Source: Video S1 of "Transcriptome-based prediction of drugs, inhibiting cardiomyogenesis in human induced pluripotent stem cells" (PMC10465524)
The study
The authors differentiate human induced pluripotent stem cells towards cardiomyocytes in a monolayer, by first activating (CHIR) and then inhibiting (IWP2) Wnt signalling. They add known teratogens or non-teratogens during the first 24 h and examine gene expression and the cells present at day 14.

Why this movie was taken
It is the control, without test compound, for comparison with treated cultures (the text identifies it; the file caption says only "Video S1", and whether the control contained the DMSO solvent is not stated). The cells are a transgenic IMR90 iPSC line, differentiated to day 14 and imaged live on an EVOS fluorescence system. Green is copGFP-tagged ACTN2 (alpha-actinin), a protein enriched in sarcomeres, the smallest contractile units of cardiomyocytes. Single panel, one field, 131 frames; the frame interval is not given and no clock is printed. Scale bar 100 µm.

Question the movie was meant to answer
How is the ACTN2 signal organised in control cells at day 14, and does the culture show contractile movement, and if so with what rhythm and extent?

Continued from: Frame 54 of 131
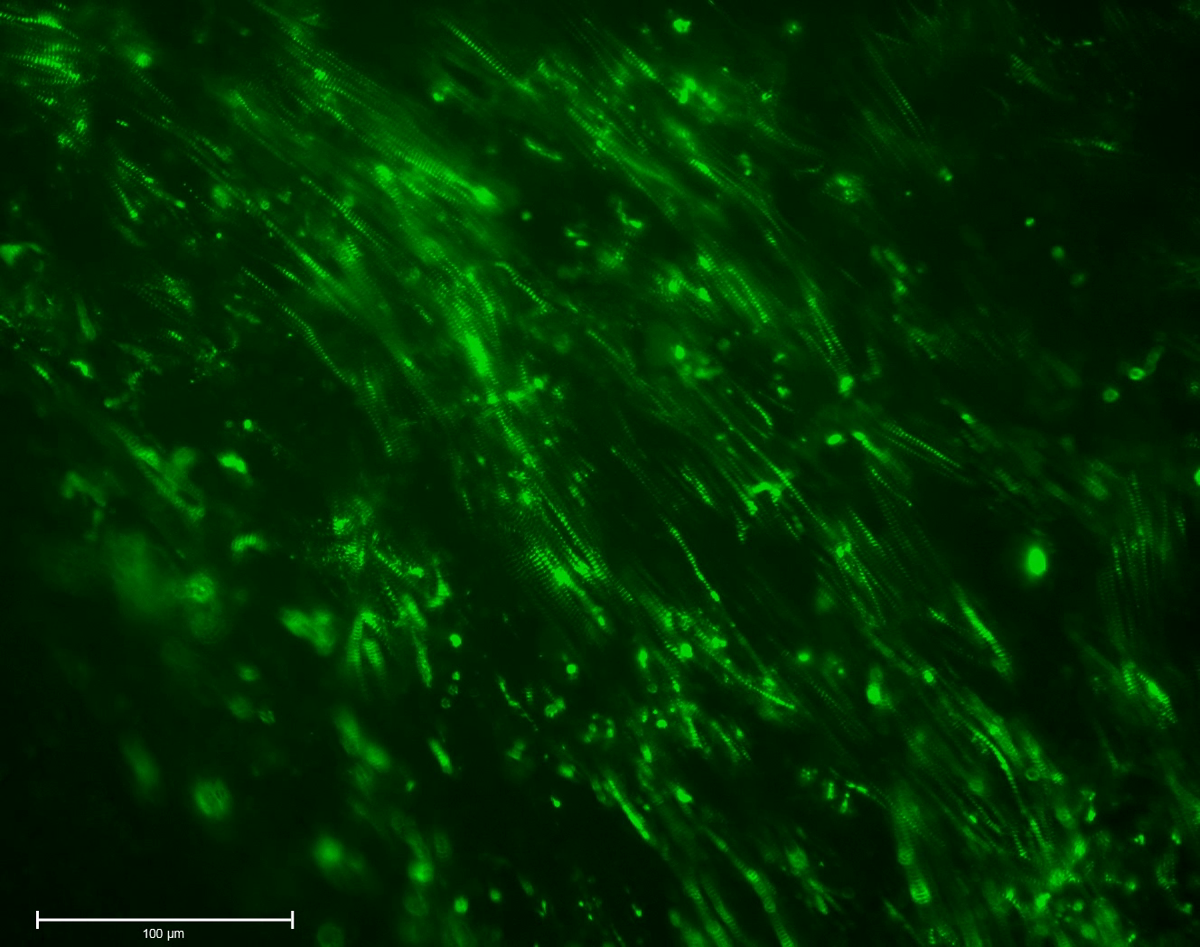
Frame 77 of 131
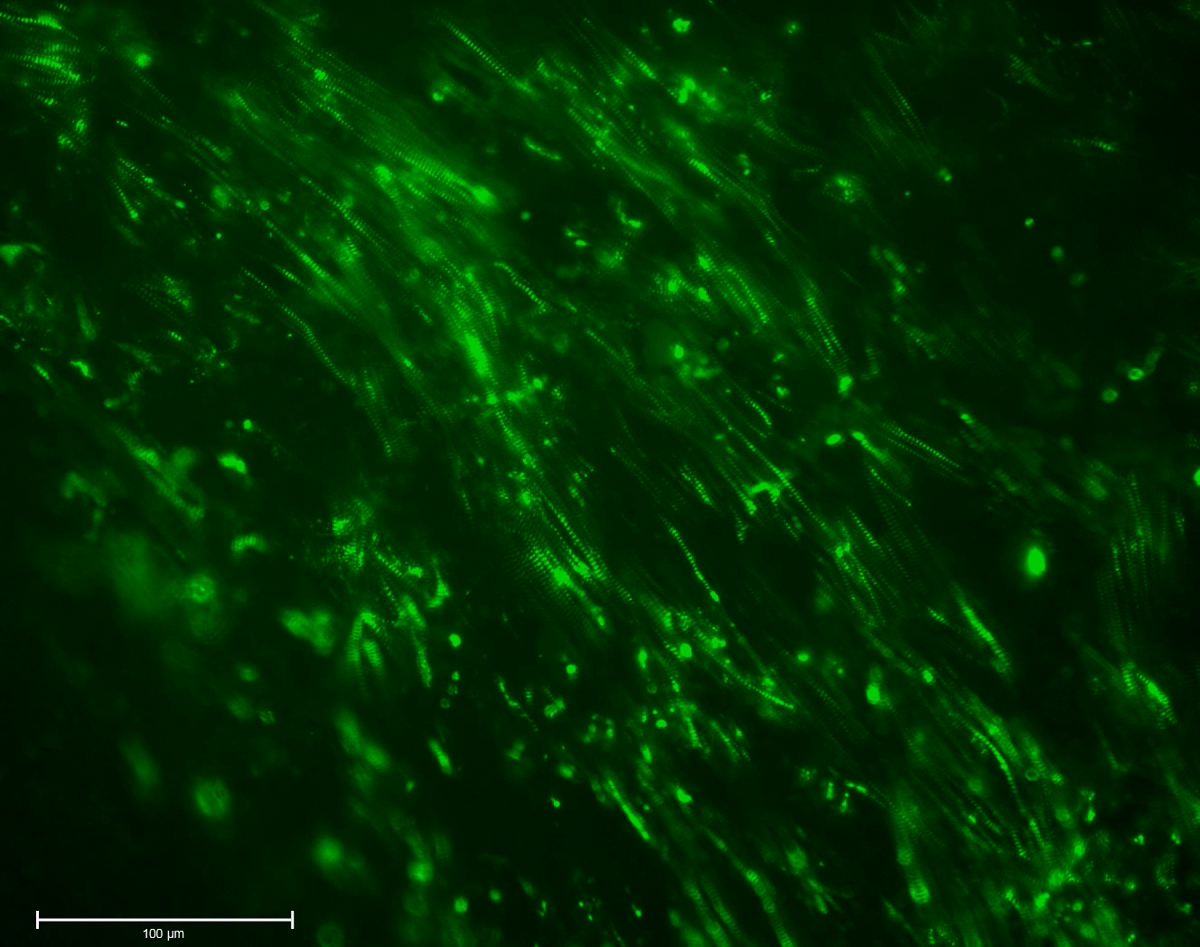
The control cardiomyocytes hold the same beat and structure across another two cycles. At matching phases, rounded bodies on the mobile side sit within about 1 µm of their earlier positions, so about 11 frames per beat still fits. Excursions remain about 3.6 µm inward and typically 5–6 µm outward, and myofibrils recover the same Z-disc patterns with no obvious ACTN2 loss.

The mobile side jumps inward within about two frames, pauses only briefly, then creeps back obliquely at about 1–1.5 µm per frame before it jumps to its outward extreme four to five frames after the inward one. It recoils within two to three frames, and slow creep follows. During the creep the tissue on the mobile side stays about 1.5% smaller in area than at rest, so these cells probably hold force until the outward pull.

This order and lag match the first recorded beat, so fully independent pacemaking, raised earlier, now looks unlikely, since such groups should drift apart. A shared pacemaker with delayed conduction, or weakly coupled groups locked together, is more probable; a slow wave remains possible but less likely.

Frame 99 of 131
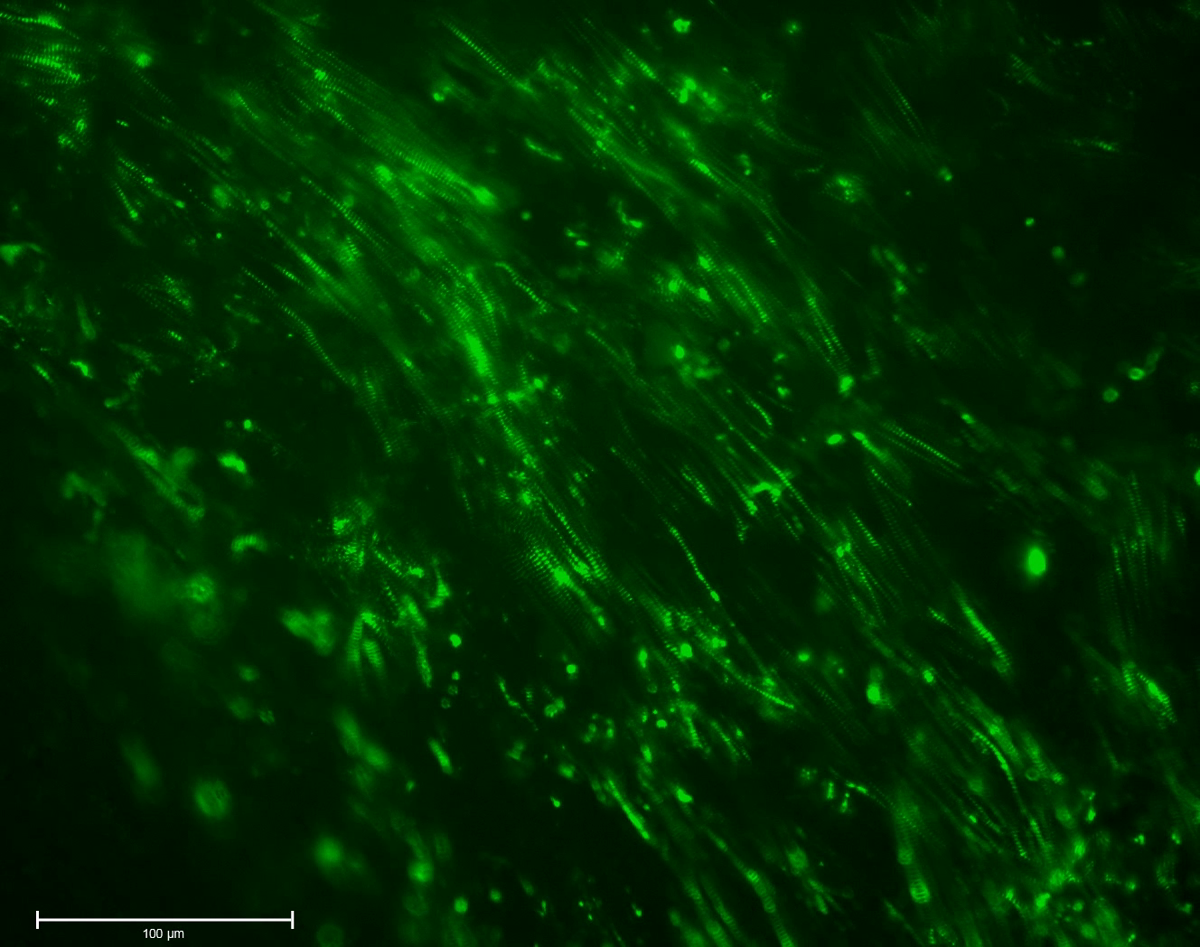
The control cardiomyocytes keep their regular beat and have not visibly changed state: after two more cycles, rounded bodies and myofibrils sit within about 1 µm of where they were, with the same Z-disc pattern and no obvious ACTN2 loss. Matching phases since frame 32 are 67 frames apart over six beats, so the period is slightly over 11 frames.

The mobile side still moves about 3–4 µm inward, creeps back obliquely, then reaches its outward extreme four to five frames after the inward one, typically 4–5 µm beyond rest and up to 7 µm at the outer side. The opposite side stays nearly still. That lag has varied by less than half a frame across eight beats since the first one, so if two groups are contracting, their rates match to better than 1%. This strengthens the case for one shared pacemaker or locked groups, but cannot separate them.

Z-discs blur during the pulls and early return, then sharpen at rest, so the sarcomeres withstand repeated loading.

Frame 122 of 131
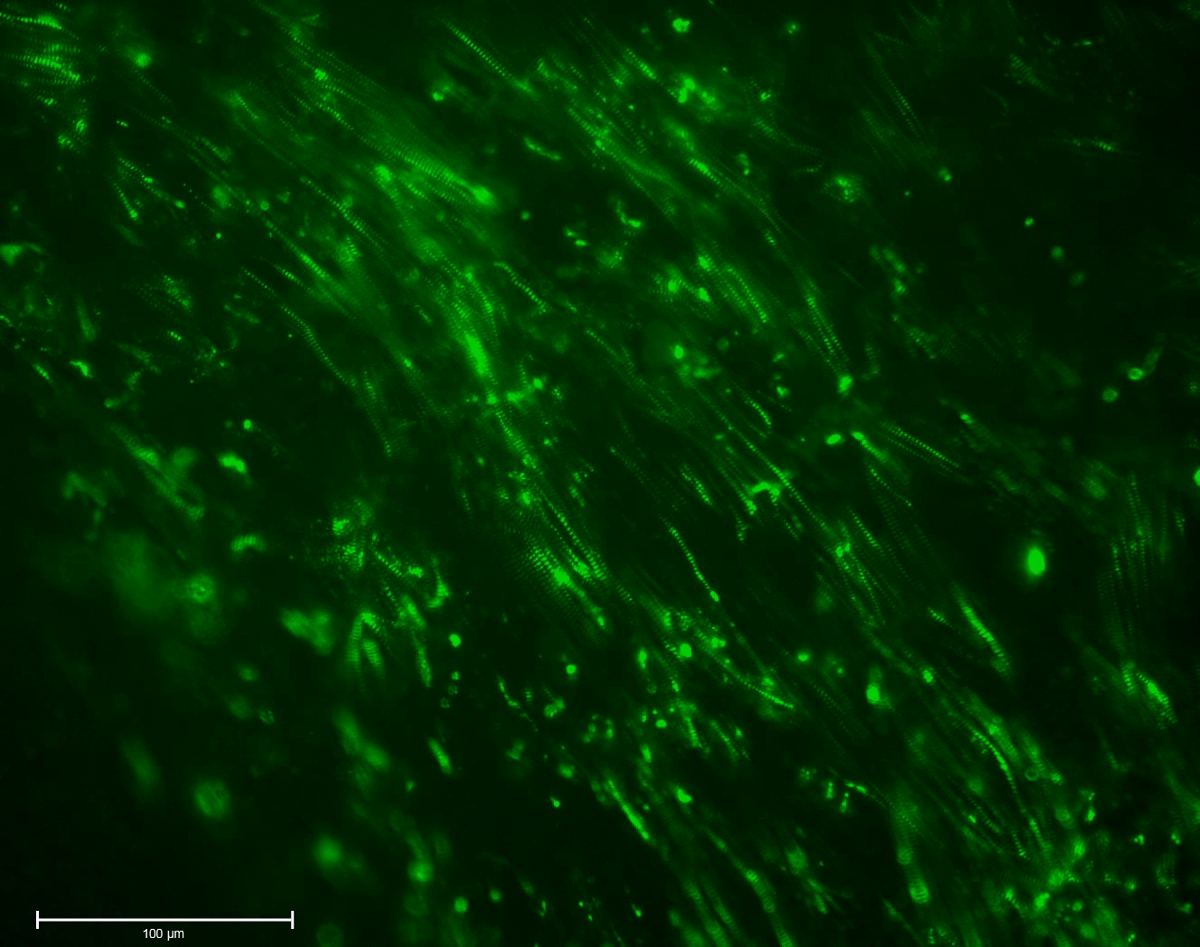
The control cardiomyocytes end this interval in the same state, two more beats on: rounded bodies and myofibrils are back within about 1 µm of their frame 99 positions, with the same Z-disc pattern. The ACTN2 signal has dimmed slowly by about 10% since the start on both sides of the field, more like photobleaching than loss from the Z-discs. The first and latest outward extremes lie about 112 frames apart over ten beats, so the period holds near 11.2 frames with no visible drift or skipped beat.

The mobile side still jumps about 3–4 µm inward, creeps back obliquely, is pulled to about 5 µm beyond rest outward, and recoils within two to three frames. The lag of four to five frames is also unchanged, again favouring one pacemaker or locked groups.

Myofibrils on that side lose their bars again during the oblique creep. The cells then move about 1 µm per frame along the fibres, a large part of one sarcomere, so motion blur can account for most of this. In the middle and on the nearly still side the bars stay readable through the beat, and their spacing changes: one bundle goes from about 1.9 to 2.0 µm during the outward pull, while others shorten by roughly 4–9%. Sarcomeres there are strained at every beat even though the cells hardly travel.

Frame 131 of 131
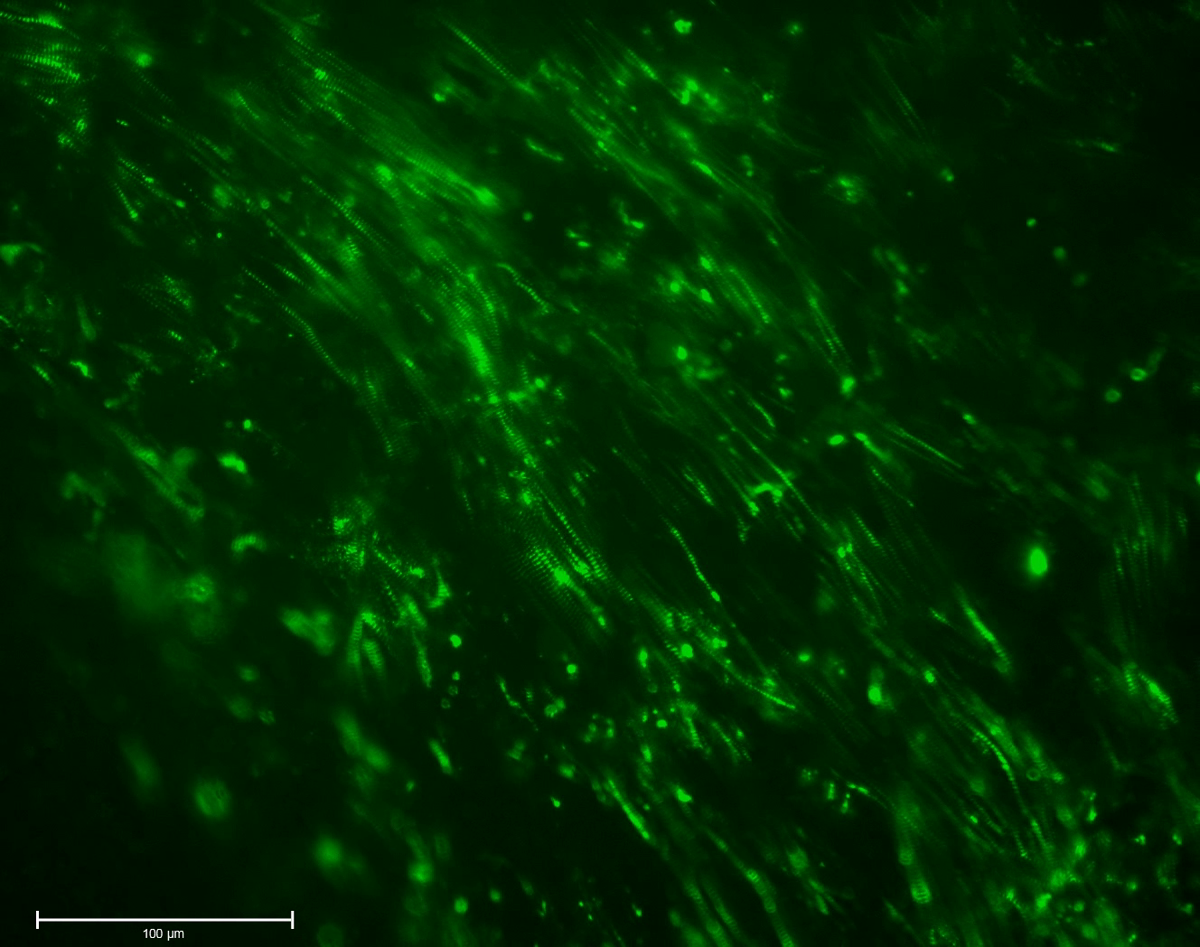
The control cardiomyocytes complete one more double pull on schedule. Rounded bodies on the mobile side move about 3–4 µm inward by frames 125–126, return obliquely at about 1 µm per frame, jump outward to the extreme at frame 130, typically about 5 µm beyond rest, and are caught recoiling in the last frame, about 1 µm outward of their frame 122 position. The inward jump comes close to ten periods after the one at frame 12. The final recoil covers in one frame what usually takes about two, so a frame may be missing before the last.

Z-discs in the outer bundle are crisp before the jump, merge into smoother lines during the oblique creep, return partly, blur through the outward pull and are still soft in the recoil. This follows the speed of the cells, so motion blur is the main explanation; a focus shift may add to it.

Overall, the culture combines uneven but locally well-striated ACTN2 with steady beating every 11.2 frames or so, with excursions of several micrometres largely on one side. Its cause, one pacemaker with delayed conduction or locked groups, stays unresolved without calcium or voltage imaging.

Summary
These iPSC-derived cardiomyocytes work as a mechanically linked sheet. Myosin should shorten sarcomeres bounded by ACTN2-rich Z-discs, and attachments carry the force to neighbouring cells. Many cells already have striated myofibrils at frame 1, mostly along one diagonal, among fragments, clumps and rounded bodies.

The sheet beats throughout, mainly on one side. In each cycle that side jumps about 3–4 µm inward, creeps back obliquely at about 1 µm per frame, is pulled outward to typically 4–6 µm beyond rest (about 2 µm at one end of that side, 7 µm at the other), and recoils. Twelve outward pulls follow one another, from frame 7 to frame 130, 11–12 frames apart (mean about 11.2), and frame 131 catches the last recoil. During the inward phase the middle and mobile tissue shrinks by about 1.5% in area, so the contraction probably lies at least partly inside the field. Frames 9, 32 and 99, at nearly the same phase, look almost identical. The ACTN2 signal dims slowly by about 10% over the movie, probably through bleaching, while the Z-disc pattern persists. The opposite side travels little. Calcium, voltage and force were not measured.

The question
The movie answers this partly. ACTN2 organisation is clear in frames 1, 9, 32 and 99: many myofibrils have regular Z-discs about 1.6–2.1 µm apart and share a main direction, but assembly is uneven. Contractile movement is also clear. Frames 4–12 resolve the outward pull, its recoil and the start of the next inward pull, and the rhythm is regular with no skipped beat. Displacement reaches several micrometres on one side and fades to 1 µm or less on the other.

The rate in beats per minute cannot be given because the frame interval is unknown, and a frame or two is probably missing at the very start and perhaps before the last frame. Z-disc spacing can be followed through the beat only where the cells move slowly, and ACTN2-negative cells are invisible. One field cannot show how typical this is of control cultures.

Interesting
First, each beat has an inward and an outward pull whose extremes are separated by a steady four to five frames, about 0.4 of the cycle. Each jump reaches the whole mobile side within about half a frame, so a slow wave crossing the field fits poorly, though passive pulling could hide one. Normal conduction is also far too fast: about 9–11 cm/s in other control iPSC-cardiomyocyte monolayers (PMC7844414), or about 5 ms across this field. Two locked groups, or one pacemaker reaching a second group after a long delay, remain. I am confident of the timing but not of the cause. Calcium or voltage imaging over a wider field, with pacing and gap-junction block, could separate them.

Second, sarcomeres in the middle and on the nearly still side change length at every beat. Some bundles lengthen by 6–9% around the outward pull while others shorten by 4–9%, although the cells there hardly travel. Shortening in some sarcomeres may be cancelled by stretch in others; in iPSC-cardiomyocytes on stiff substrates, coupled sarcomeres compete in this way (PMC13574337). Passive stretch or tilting of the fibrils could contribute. ACTN2 order and net movement are therefore poor guides to which cells are mechanically loaded. Calcium imaging with traction-force measurement would show which of them contract actively.

Third, Z-discs on the mobile side lose their separate bars whenever the cells move fast along the fibres, including the oblique creep after the inward pull, and regain them at rest. Motion blur therefore explains most of the loss. Where bars remain readable at the inward extreme, some spacings shorten by up to about 5% and others lengthen, with almost no average change. Faster imaging in a thin volume, with and without a myosin inhibitor, could show which sarcomeres drive each pull.

